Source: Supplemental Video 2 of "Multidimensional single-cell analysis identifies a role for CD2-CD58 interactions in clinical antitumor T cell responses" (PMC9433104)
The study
The authors use time-lapse imaging microscopy in nanowell grids (TIMING) to follow individual human CD19-specific CAR T cells, alone or with tumour cells, and relate each cell's behaviour to its killing, cytokine secretion, gene expression and surface proteins.

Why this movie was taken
It is one of a pair of example movies from assays of CAR T cells without tumour cells, used to classify single cells by their movement before retrieving them for gene expression profiling. One panel shows one square nanowell (dark outline, grey background image) with a single T cell in blue; the methods say T cells were labelled with PKH67 dye, so the blue is probably a display colour for it. No other marker is identified in the frames. Images every 5 min; the printed clock (hh:mm) runs from 02:00 to 05:55, although the methods give 3 h for this assay. Scale bar 10 µm.

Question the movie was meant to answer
How do the position and shape of a single CAR T cell, with no tumour cell present, behave over time in the well?

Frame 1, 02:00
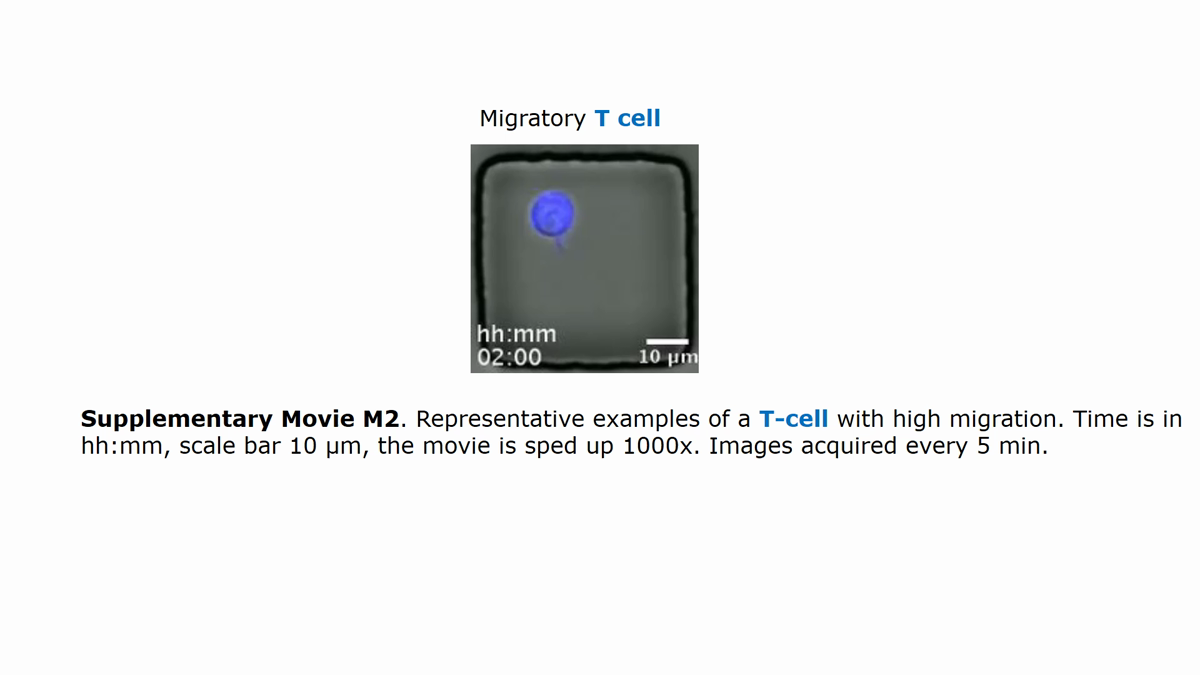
The system is one human CAR T cell, engineered to recognise CD19, alone in a nanowell about 50 µm across with no tumour cell to engage its receptor. Any movement must therefore come from the cell's own motility programme and its contact with the well floor and walls. In T cells generally, crawling needs polarity: Arp2/3-driven actin growth pushes out a leading edge, while myosin II contracts the rear and gathers it into a trailing uropod, with the microtubule-organising centre usually behind the nucleus. Without a chemokine gradient or target, such cells typically search by alternating runs, pauses and turns. The experiment asks how much of this behaviour a single cell shows unprompted, so that motility can be linked to its gene expression.

At 02:00 the cell has a nearly spherical body about 10 µm wide, lying off-centre near one corner but clear of the walls, so its cortex is probably under fairly even tension, without a broad leading edge. It is not fully symmetric, though: a thin process, roughly 3–4 µm long and carrying the presumed PKH67 membrane label, extends toward the well interior. This could be a uropod remnant or retraction fibre left by earlier movement, or an exploratory protrusion; one frame cannot decide, nor show whether the cell is moving.

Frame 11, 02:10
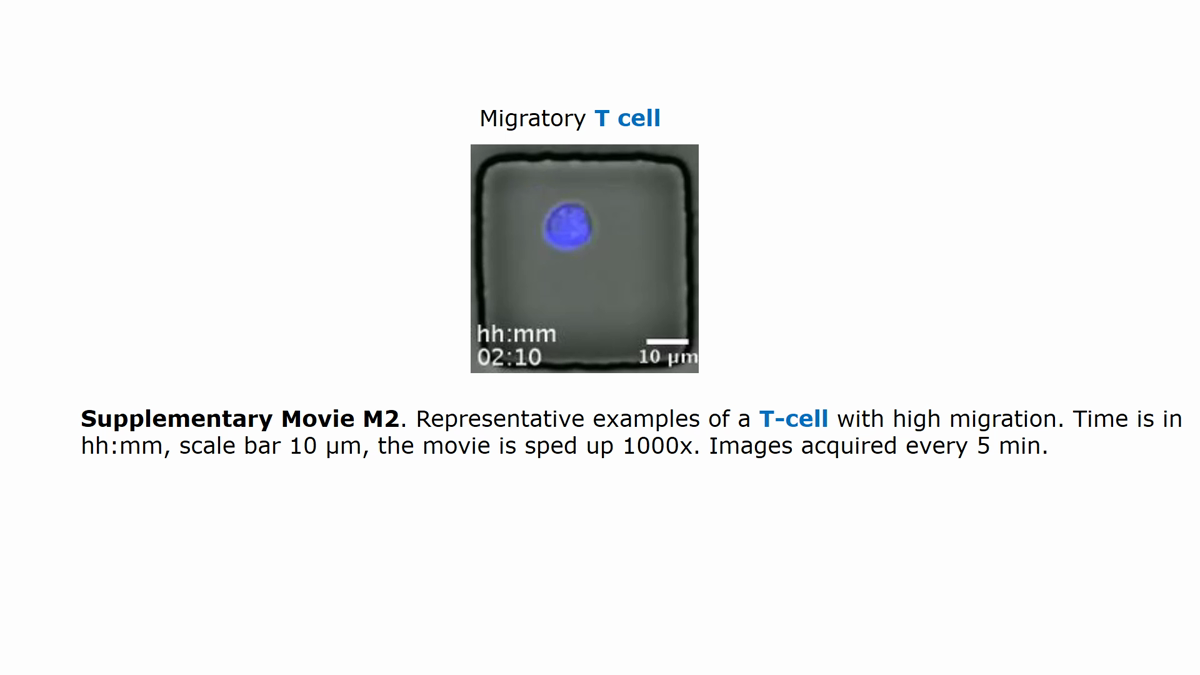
The T cell changes position and reverses direction while showing no sign of polarity. In the first 5 min its body shifts about 3 µm toward the nearest side wall and the thin process disappears. In the next 5 min it goes about 7 µm the other way, toward the well interior, passing its starting point. That second step averages roughly 1.5 µm/min, a minimum because the path between images is unseen. With no target or known chemical cue, the likeliest driver is the cell's own actomyosin, perhaps through small protrusions or blebs, or a front built and lost between images. Passive displacement of a weakly attached, rounded cell is also possible, since neither image shows a front or rear.

The process was short-lived and did not steer the first step, which weakly favours a retracting remnant over a leading protrusion. At 02:05 and 02:10 the cell is equally round, about 11 µm wide, with label spread across it, so its cortex still seems to be under even tension.

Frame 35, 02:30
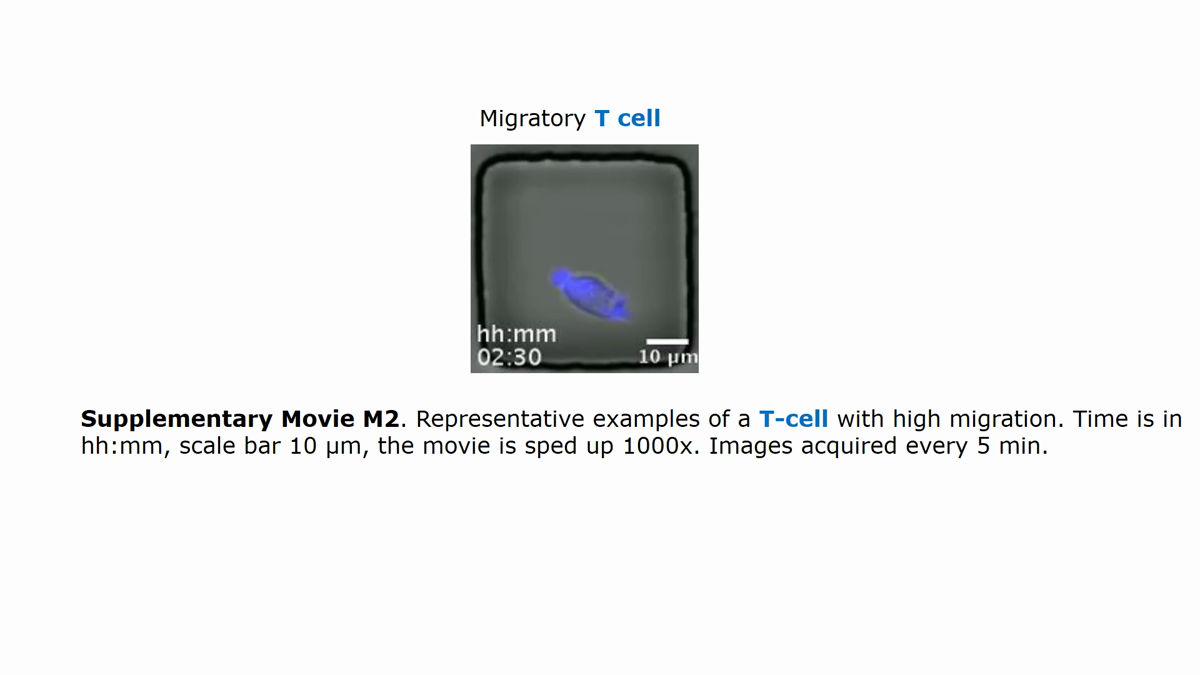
The T cell switches from rounded wandering to polarised crawling. At 02:15 it is still round, has slipped back about 5 µm toward the adjoining wall, and carries a short labelled stub on the side facing that wall, probably a remnant or a brief probe. By 02:20 it has stretched to nearly 20 µm away from that wall, with a knob of concentrated label staying where the body had been and a narrow tip reaching into the well. This knob is probably the uropod, since it stays at the trailing end through 02:30; its strong signal fits folded or piled-up membrane, while the dimmer forward part of the cell suggests a thinner, spread region. The stub lay roughly on the side that became the rear, so it did not foretell the front.

Progress is uneven: the body gains only about 2 µm by 02:25 as the front swings sideways, then covers about 13 µm by 02:30, at least 2.5 µm/min, with the knob pulled along. Front extension followed by rear release suggests actin-driven protrusion alternating with myosin contraction.

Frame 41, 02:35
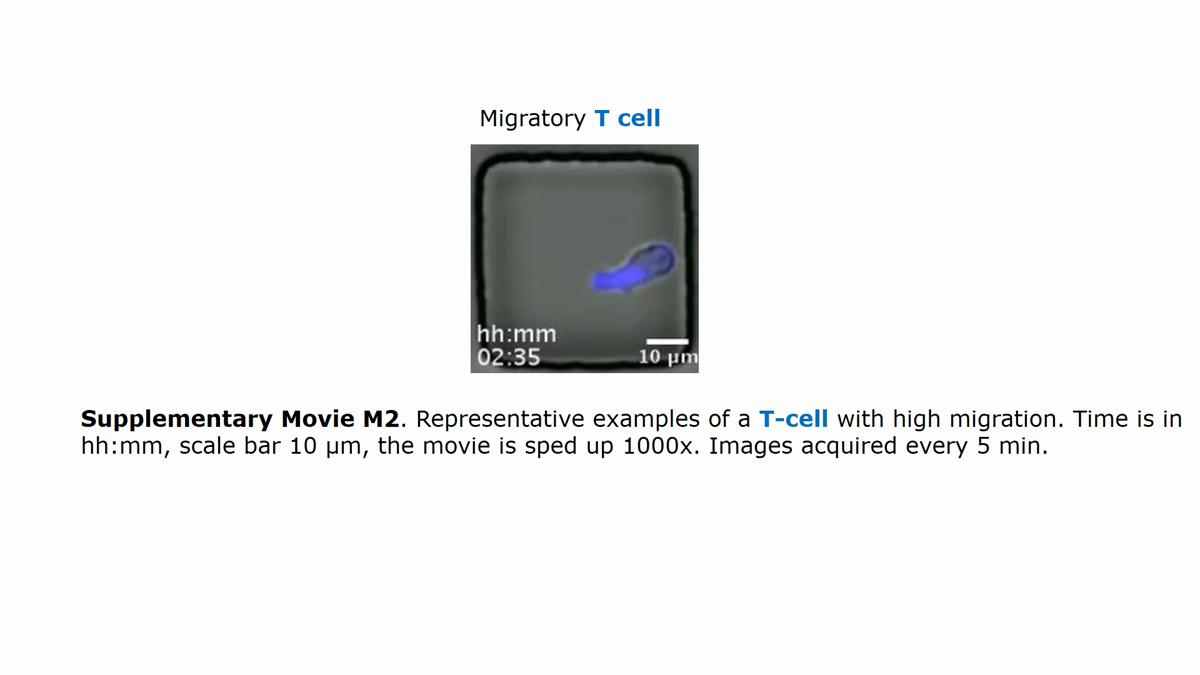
The T cell keeps crawling, but it has turned and reorganised into a "hand-mirror" shape. Its body advances about 12 µm in 5 min, again at least 2.4 µm/min, and its axis swings roughly 50°, so the broad, rounded front now lies within about 2 µm of a side wall. With no visible target, this probably reflects actin growth shifting to one side of the leading edge. The turn comes before any visible wall contact, although a brief touch between images is possible.

The presumed PKH67 label now fills a narrow rear about 10 µm long, while the bulky front is dim. T cell uropods are typically only 3–5 µm long and joined to the round, nucleus-containing body by a narrowing zone that holds the microtubule-organising centre (PMC2276041). The labelled rear is therefore probably the uropod plus that zone. Myosin contraction would gather membrane there, and internalised dye could collect with endo-lysosomes, which accumulate at the uropod of migrating T cells (PMC13503823). The tail lies about where the mid-body was, so the whole cell advanced rather than merely stretching. However, the ends were not tracked between images, so a polarity flip is not fully excluded.

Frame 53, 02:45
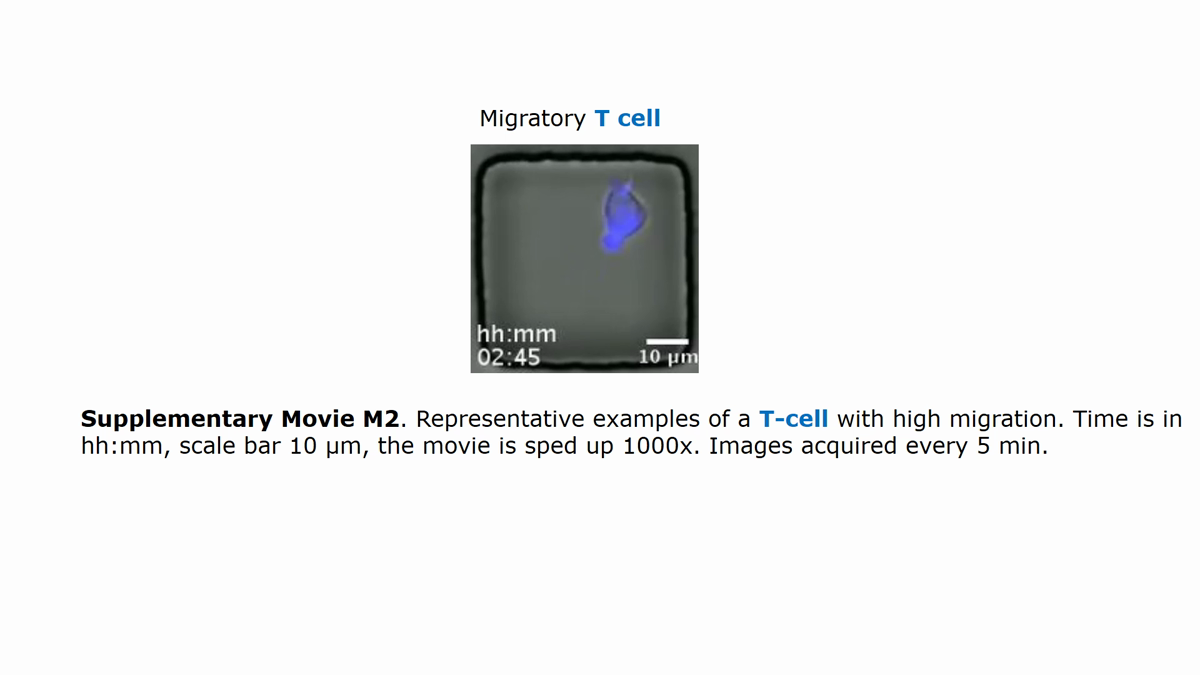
The T cell turns away from the side wall without losing its polarity. Its knob of concentrated label stays at the trailing end in each image, which supports the uropod reading and makes a polarity flip less likely. By 02:40 the front has slid about 8 µm along the wall, almost touching it, and has split into a broad tip beside the wall and a thin labelled process on its interior side, pointing toward the adjoining wall. By 02:45 the wall-side tip is gone and the cell has swung toward the process, its body and rear both advancing about 10 µm, at least 2 µm/min.

T cells often steer this way, with competing protrusions and one winning. Here the wall probably blocked one branch, though chance selection is possible: in neutrophil-like cells, fronts split by an obstacle resolve by a late, apparently random choice (PMC10150694). The cell also shortens from about 20 to 15 µm and broadens, consistent with myosin contraction drawing up the rear. Fine processes now project ahead, toward the adjoining wall; they could be filopodia-like probes or folds of a thin leading edge.

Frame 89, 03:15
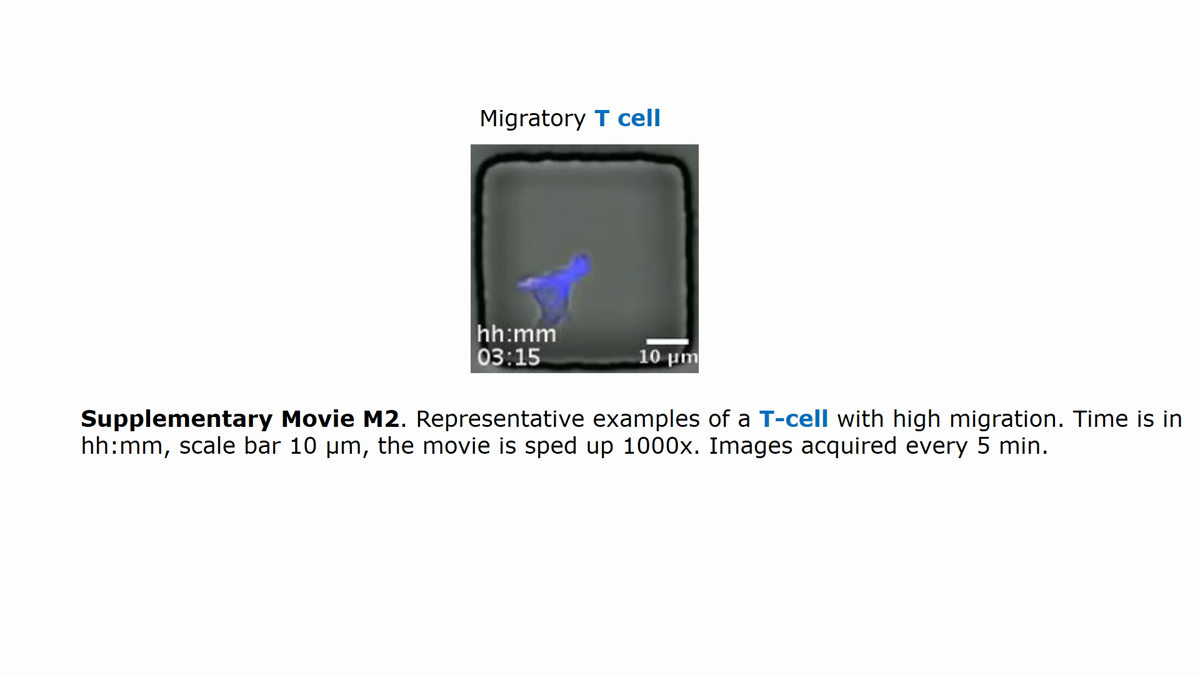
The T cell goes through a full cycle: it stretches, loses polarity, pauses and then repolarises on a new axis. By 02:50 it has lengthened to about 20 µm, with a forked front close to the adjoining wall and the labelled knob still trailing. By 02:55 it has withdrawn both ends into a body about 11 µm wide, with the label spread more evenly, and it shifts only about 1 µm by 03:00. Such collapse would fit weaker protrusion and contraction all around the cortex; the wall may have triggered it, or it paused spontaneously. This stillness weakens drift as a general explanation for the earlier rounded movements.

Already at 03:00 the label thins over 3–4 µm of the flank facing the side wall. By 03:05 a knob and a forked front have re-formed, with the front on that same flank, so the thin zone was probably the first sign of a new front. The front then swings roughly 90° while the knob shifts only 2–3 µm, probably because the interior-facing branch wins. The cell crosses the well, its body advancing 12–13 µm per image, about 2.5 µm/min at minimum. At 03:15 it has branched again behind its new front, with the uropod-like knob still trailing.

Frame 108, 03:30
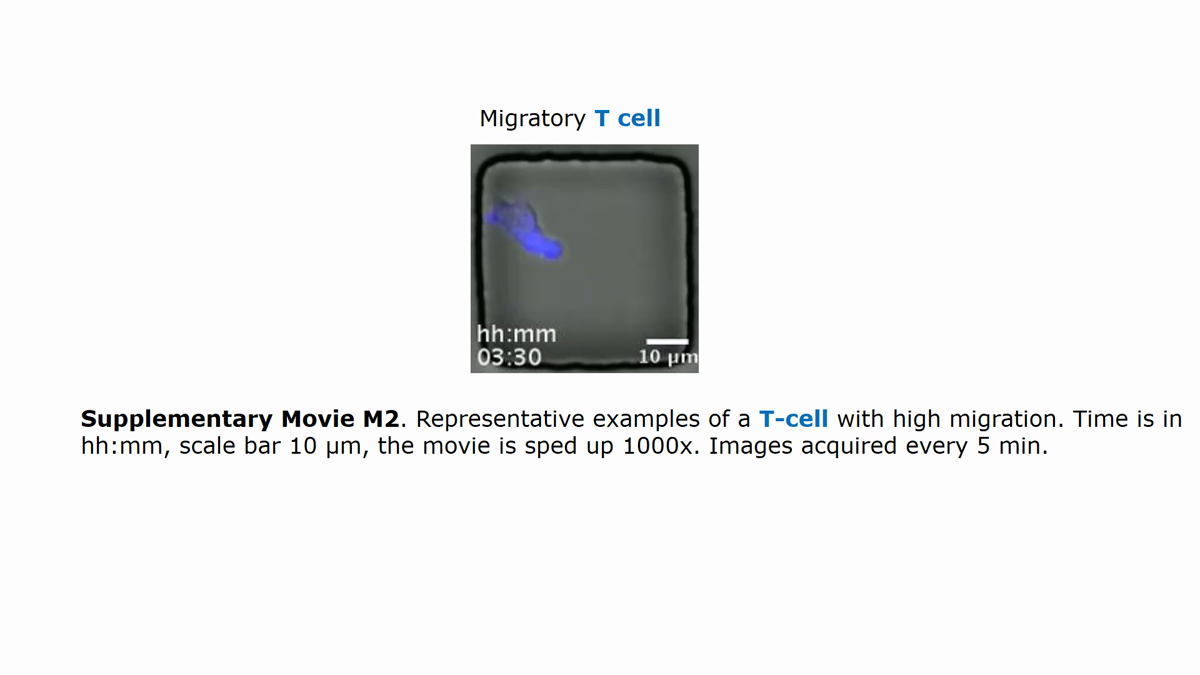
The T cell steers with its front and drags its uropod behind, making two turns without rounding up. By 03:20 the branch that sat behind the front at 03:15 appears to have won: the cell points along it toward the side wall, the competing front is gone, and the labelled knob has moved about 8 µm. By 03:25 the dim, ruffled front has swung roughly 90° to run alongside the wall while the rear keeps its old axis, giving an L-shaped cell whose knob moves only about 4 µm. By 03:30 the bend has straightened and the knob advances another 8–9 µm.

This order suggests that actin growth resets direction first, and that myosin contraction then pulls the rear into line. The knob persists through both turns, further favouring steering over polarity reversal. The second turn precedes any visible wall contact, although the thin front could have touched unseen. At 03:30 the front is forked again, with one labelled process nearly at the wall.

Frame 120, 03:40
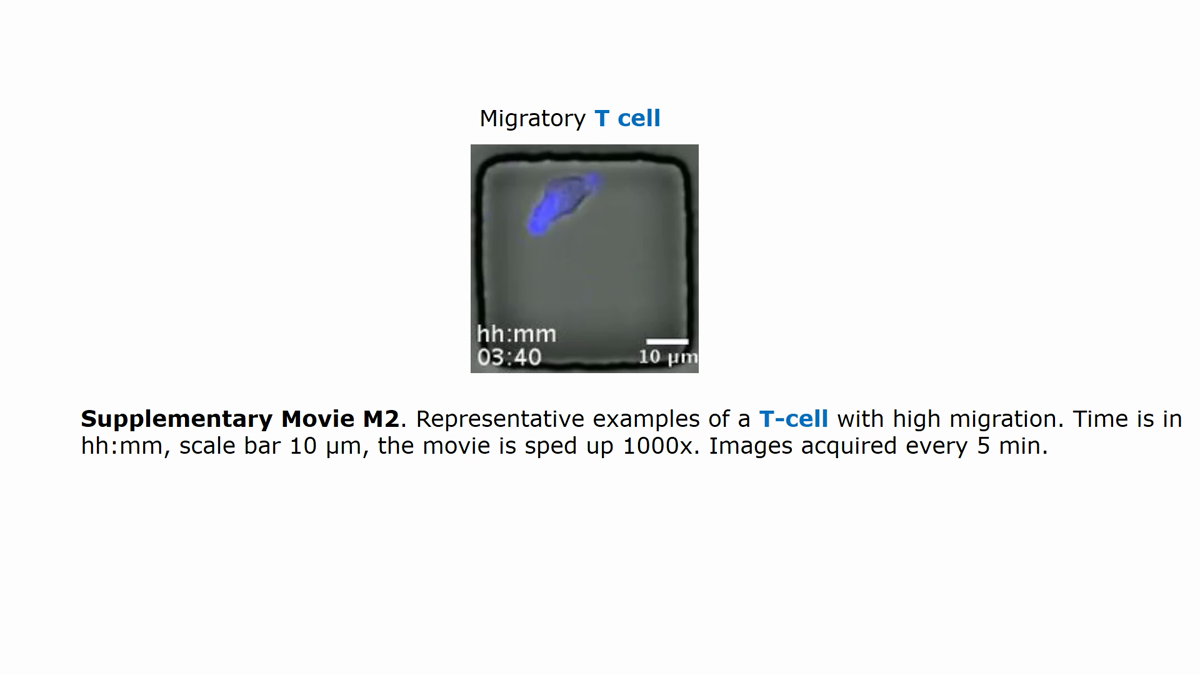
The T cell gets out of the well corner by pivoting its front around a slow rear, with no rounding up. By 03:35 the process beside the side wall has been withdrawn and the dim front has swung about 30° into the corner, within roughly 2 µm of both walls. The labelled knob shifts only about 3 µm, so the cell stretches to just over 20 µm, with a narrow waist just ahead of the knob. By 03:40 the front lies about 13 µm away, along the adjoining wall and pointing back across the well, while the knob has moved only 5–6 µm.

The slow knob suggests a rear held by adhesion, while protrusion is rebuilt on the open side; myosin contraction probably forms the waist and draws the rear forward. Confinement by two walls may have favoured this turn, but the cell has also turned away from walls. Whether the front swept round or was replaced by a new protrusion is unseen. A labelled process now leads the dim front.

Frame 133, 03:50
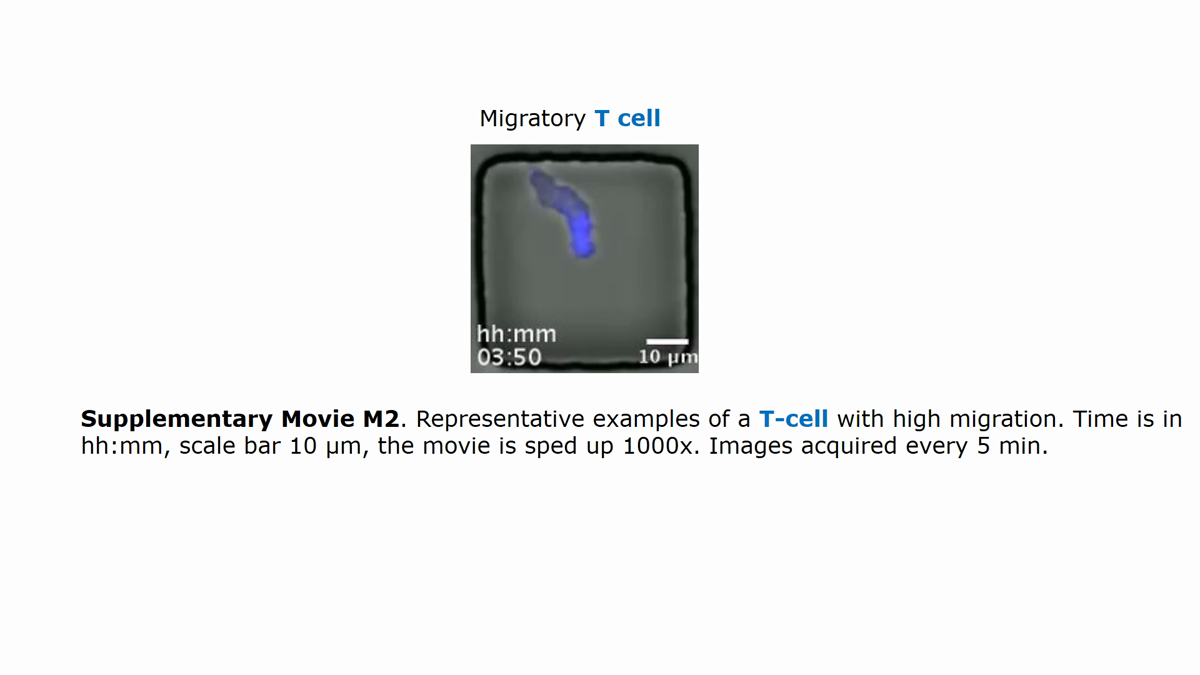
The T cell reverses its heading through a continued bend, without rounding up, and returns toward the corner it had just left. By 03:45 the labelled process that led the front is gone, leaving only a thin spike on its side, and the dim front has turned about 55° to face the adjoining wall. By 03:50 it has turned roughly another 50° the same way, its tip now close to that wall. Actin growth has probably moved repeatedly to the same flank of the front; the wall may have helped, but turning began before visible contact.

The knob first slips 4–5 µm backward as the cell stretches into an elbow, then swings about 13 µm across to trail the new axis. That weakens my earlier idea of a rear held by adhesion: a loosely attached uropod, as described in other T cells, fits better, with myosin contraction and the turning body dragging it round. An unseen polarity flip between images remains possible.

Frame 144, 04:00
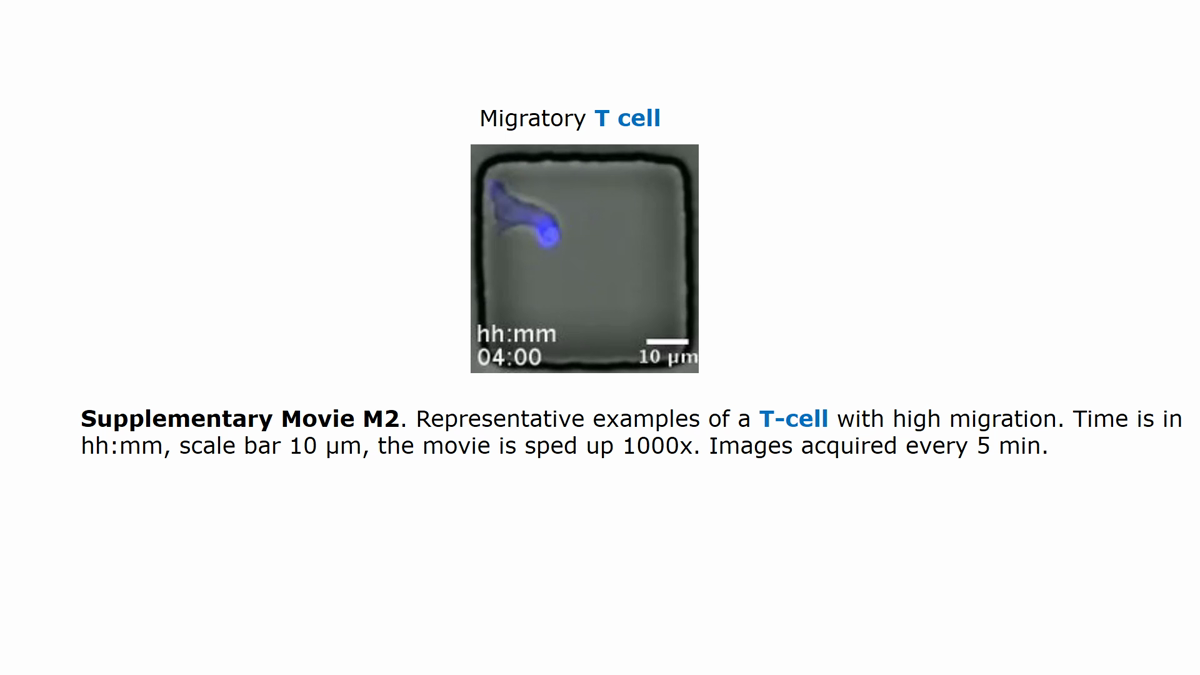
The T cell carries on its turn in the same direction, then forks against the side wall without rounding up. By 03:55 the dim front has swung off the adjoining wall to point at the side wall, and the labelled knob has moved about 11 µm to trail the new line. The rear therefore catches up once the front has chosen a heading, as in the earlier turns.

By 04:00 the front has almost reached the side wall and split: a thick branch points into the corner, and a thin process runs along the wall the other way. Actin growth may have divided because the wall blocked the way ahead, though the cell has also forked in the open. Meanwhile the body shifts about 5–6 µm and the knob about 10 µm, both partly away from the adjoining wall. A sideways-sliding knob again fits a loosely attached uropod. The competition between branches is not yet settled.

